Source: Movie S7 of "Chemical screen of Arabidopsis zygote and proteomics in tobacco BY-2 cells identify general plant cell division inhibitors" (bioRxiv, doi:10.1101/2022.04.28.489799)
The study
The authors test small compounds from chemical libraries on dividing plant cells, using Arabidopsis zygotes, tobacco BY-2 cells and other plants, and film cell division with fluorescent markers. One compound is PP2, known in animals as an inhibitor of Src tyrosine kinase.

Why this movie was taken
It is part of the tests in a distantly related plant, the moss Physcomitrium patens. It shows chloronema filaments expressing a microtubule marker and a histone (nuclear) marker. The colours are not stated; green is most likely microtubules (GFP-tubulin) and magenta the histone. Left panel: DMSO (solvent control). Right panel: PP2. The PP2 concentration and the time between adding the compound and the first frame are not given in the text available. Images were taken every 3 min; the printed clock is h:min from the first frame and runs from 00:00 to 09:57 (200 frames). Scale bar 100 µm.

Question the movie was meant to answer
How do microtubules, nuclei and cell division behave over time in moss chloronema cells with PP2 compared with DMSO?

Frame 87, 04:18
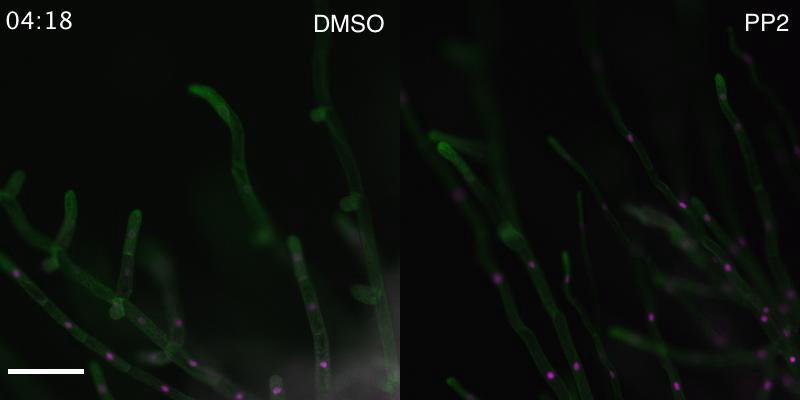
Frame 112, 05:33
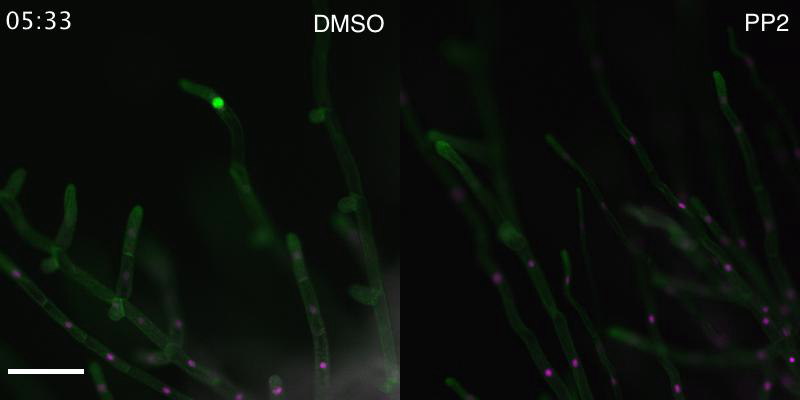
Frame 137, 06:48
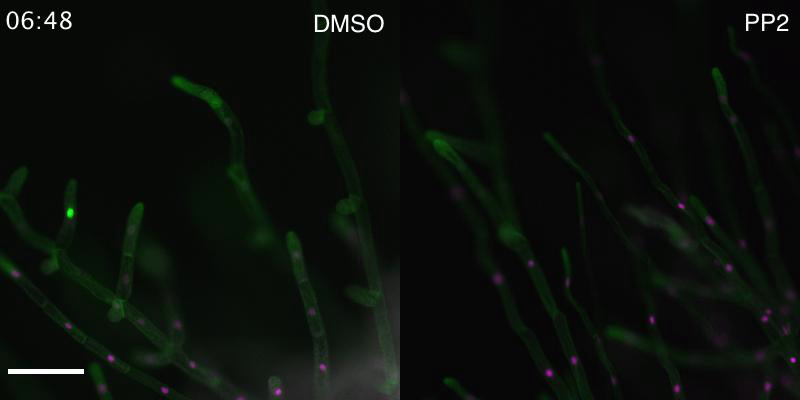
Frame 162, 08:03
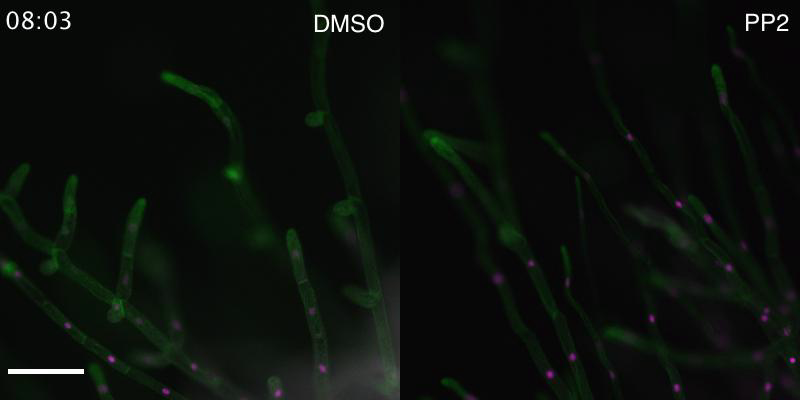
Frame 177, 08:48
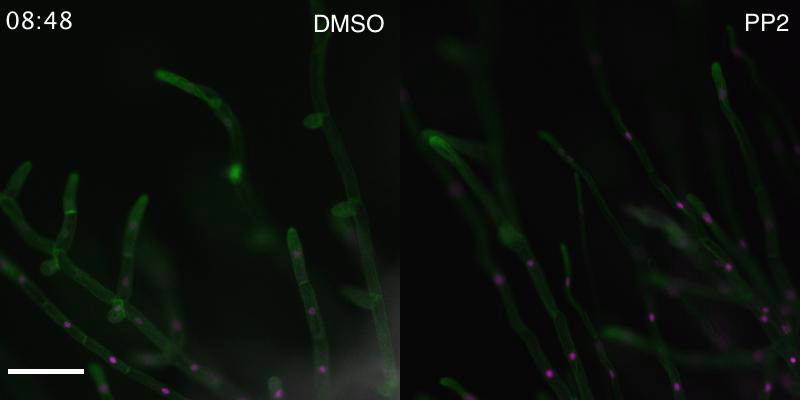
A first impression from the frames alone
Reunion is one-sided: the basal nucleus travels toward the tip, while the apical nucleus keeps its place. Seen: in all three pairs the nucleus farther from the tip makes most of the move (starting at about 04:30, 06:00 and 07:54), at roughly 15-20 µm per hour in the best-followed cell. Established: moss nuclei are positioned by cytoskeletal motors, and the apical nucleus keeps pace with the growing tip. Inference: without a wall, the basal nucleus may fall under the apical cell's positioning system. Mutual attraction between nuclei would instead be expected to move both. Only three pairs are seen, one of them out of focus.

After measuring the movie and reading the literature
Rear nucleus travels forward to rejoin its twin
In four of five drug-treated moss cells with two nuclei and no visible wall between them, the two came back together within the movie, and each time the rear nucleus made most of the journey, towards the growing tip, while the front nucleus moved little.

What this movie cannot tell comes first: no perturbation of microtubules, actin or motors was filmed after the nuclei separated, so the cause of the movement is untested. The movement itself is seen.

When a moss tip cell divides, a wall normally separates the daughter nuclei. In two DMSO divisions followed for more than seven hours, the wall forms and the basal nucleus moves 23-31 µm away from the tip and stays there.

With PP2, five cells with two nuclei and no visible wall could be followed; in three of them the division itself is seen. Four of the five reunite within the movie; the fifth had not after about six hours. In four of four reunions the basal nucleus does most of the travelling: 35, 45, 81 and 25 µm tipward from turn-round to contact, while the apical nucleus moved 1.7 µm tipward, 5.8 rearward, 10.7 tipward and 1.3 rearward. One of the four is blurred and overlaps another filament. Drift after frame 60 is about a pixel. The first reader counted three pairs; the longest trip, in a thin central filament, was probably missed.

Three measurements limit the claim. First, speed is not steady: it rises from 3-18 to peaks of 26-46 µm/h as the gap narrows, but only one cell speeds up right to contact; one levels off and two slow over the last 11-18 µm. Second, the apical nucleus keeps its place in the image better than behind the tip: in three of four cells it falls back to 38-44 µm from the tip. Third, early in the central filament the apical nucleus itself moved back towards its partner and then reversed.

My inference is that tip-directed nuclear positioning, no longer interrupted by a wall, also takes hold of the basal nucleus. A paper opened here states that KCH kinesins position moss nuclei, but no motor or track is visible in this movie. The first reader argued that mutual attraction should move both nuclei. That is too strong: an anchored front nucleus would hardly move, and the speed-up and small recoils fit a pull, while the late slowing and the central cell's final approach do not. Gap and elapsed time change together, so four cells cannot decide. Slow drift is unlikely: another nucleus moved tipward only about 2.5 µm/h.

The source reports binucleate cells with later fusion, and Fig. S7C pictures one of these pairs without remarking on direction or speed; the journal version says the same. A moss study of cytokinesis failure describes two-nucleus cells, without this movement in the passages read. The most relevant nuclear-migration papers could not be opened, so I class this as a new case of a known kind. A deciding test is to depolymerise microtubules or actin after separation, or to cut between the nuclei with a laser.

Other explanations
1. Pull between the nuclei with the apical one anchored, about 30%. FOR: all four speed up as the gap narrows; apical recoil in C (5.8 µm) and E (4.7 µm from widest gap); slip relative to the tip in A, C, E; early rearward approach of the apical nucleus in D. AGAINST: in D's final reunion the apical nucleus moved away; D and E slow at the end; movement begins with 40-80 µm between nuclei; no link is visible. One-sidedness alone does not exclude this, since an anchored partner would hardly move.
2. Delayed release (cell cycle or drug decay switching transport on), about 15%. Turn-rounds spread over frames 60-131, so not one dish-wide event; gap and elapsed time change together, so time- and distance-dependence cannot be separated.
3. Passive cytoplasmic or vacuolar drift, about 4%. Nucleus F moved tipward only about 2.5 µm/h (frames 60-192). Plastids were not tracked.
4. Overlap or focus change, about 1% for A and D, more for E and for C's blurred start.

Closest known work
Nearest opened: PMC9971157, the published version of the source: same binucleation and later fusion in moss. Left as new: which nucleus moves, the distances, and the speed-up. 
PMC6433463 (opened): moss kinetochore RNAi gives cytokinesis failure and cells with 'two large nuclei', some later dividing with a single spindle; no one-sided reunion in the passages read; its videos were not seen, so it may show it. 
PMC8298521 (opened): states that moss KCH kinesins redundantly mediate nuclear positioning; no binucleate cells in the passages read. 
Recalled leads, not found or opened: kinesin-ARK, KCBP and KCH studies of nuclear migration after division in moss apical cells.

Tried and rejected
Image drift as the cause: rejected by registration and neighbour tracks. The claim that the basal nucleus speeds up until contact: dropped, true only of A. The claim that the apical nucleus keeps its place behind the tip: not true of A, C, E. Two spots at about (765, 310/318) stay about 10 px apart all movie; not counted. BY-2 and zygote movies as repeats: no comparable trip. DMSO d3 (too short), d4 (out of focus) and d5 (image edge) not counted. True fusion versus contact cannot be resolved at 10x. Two scripts failed on code errors and were rerun.

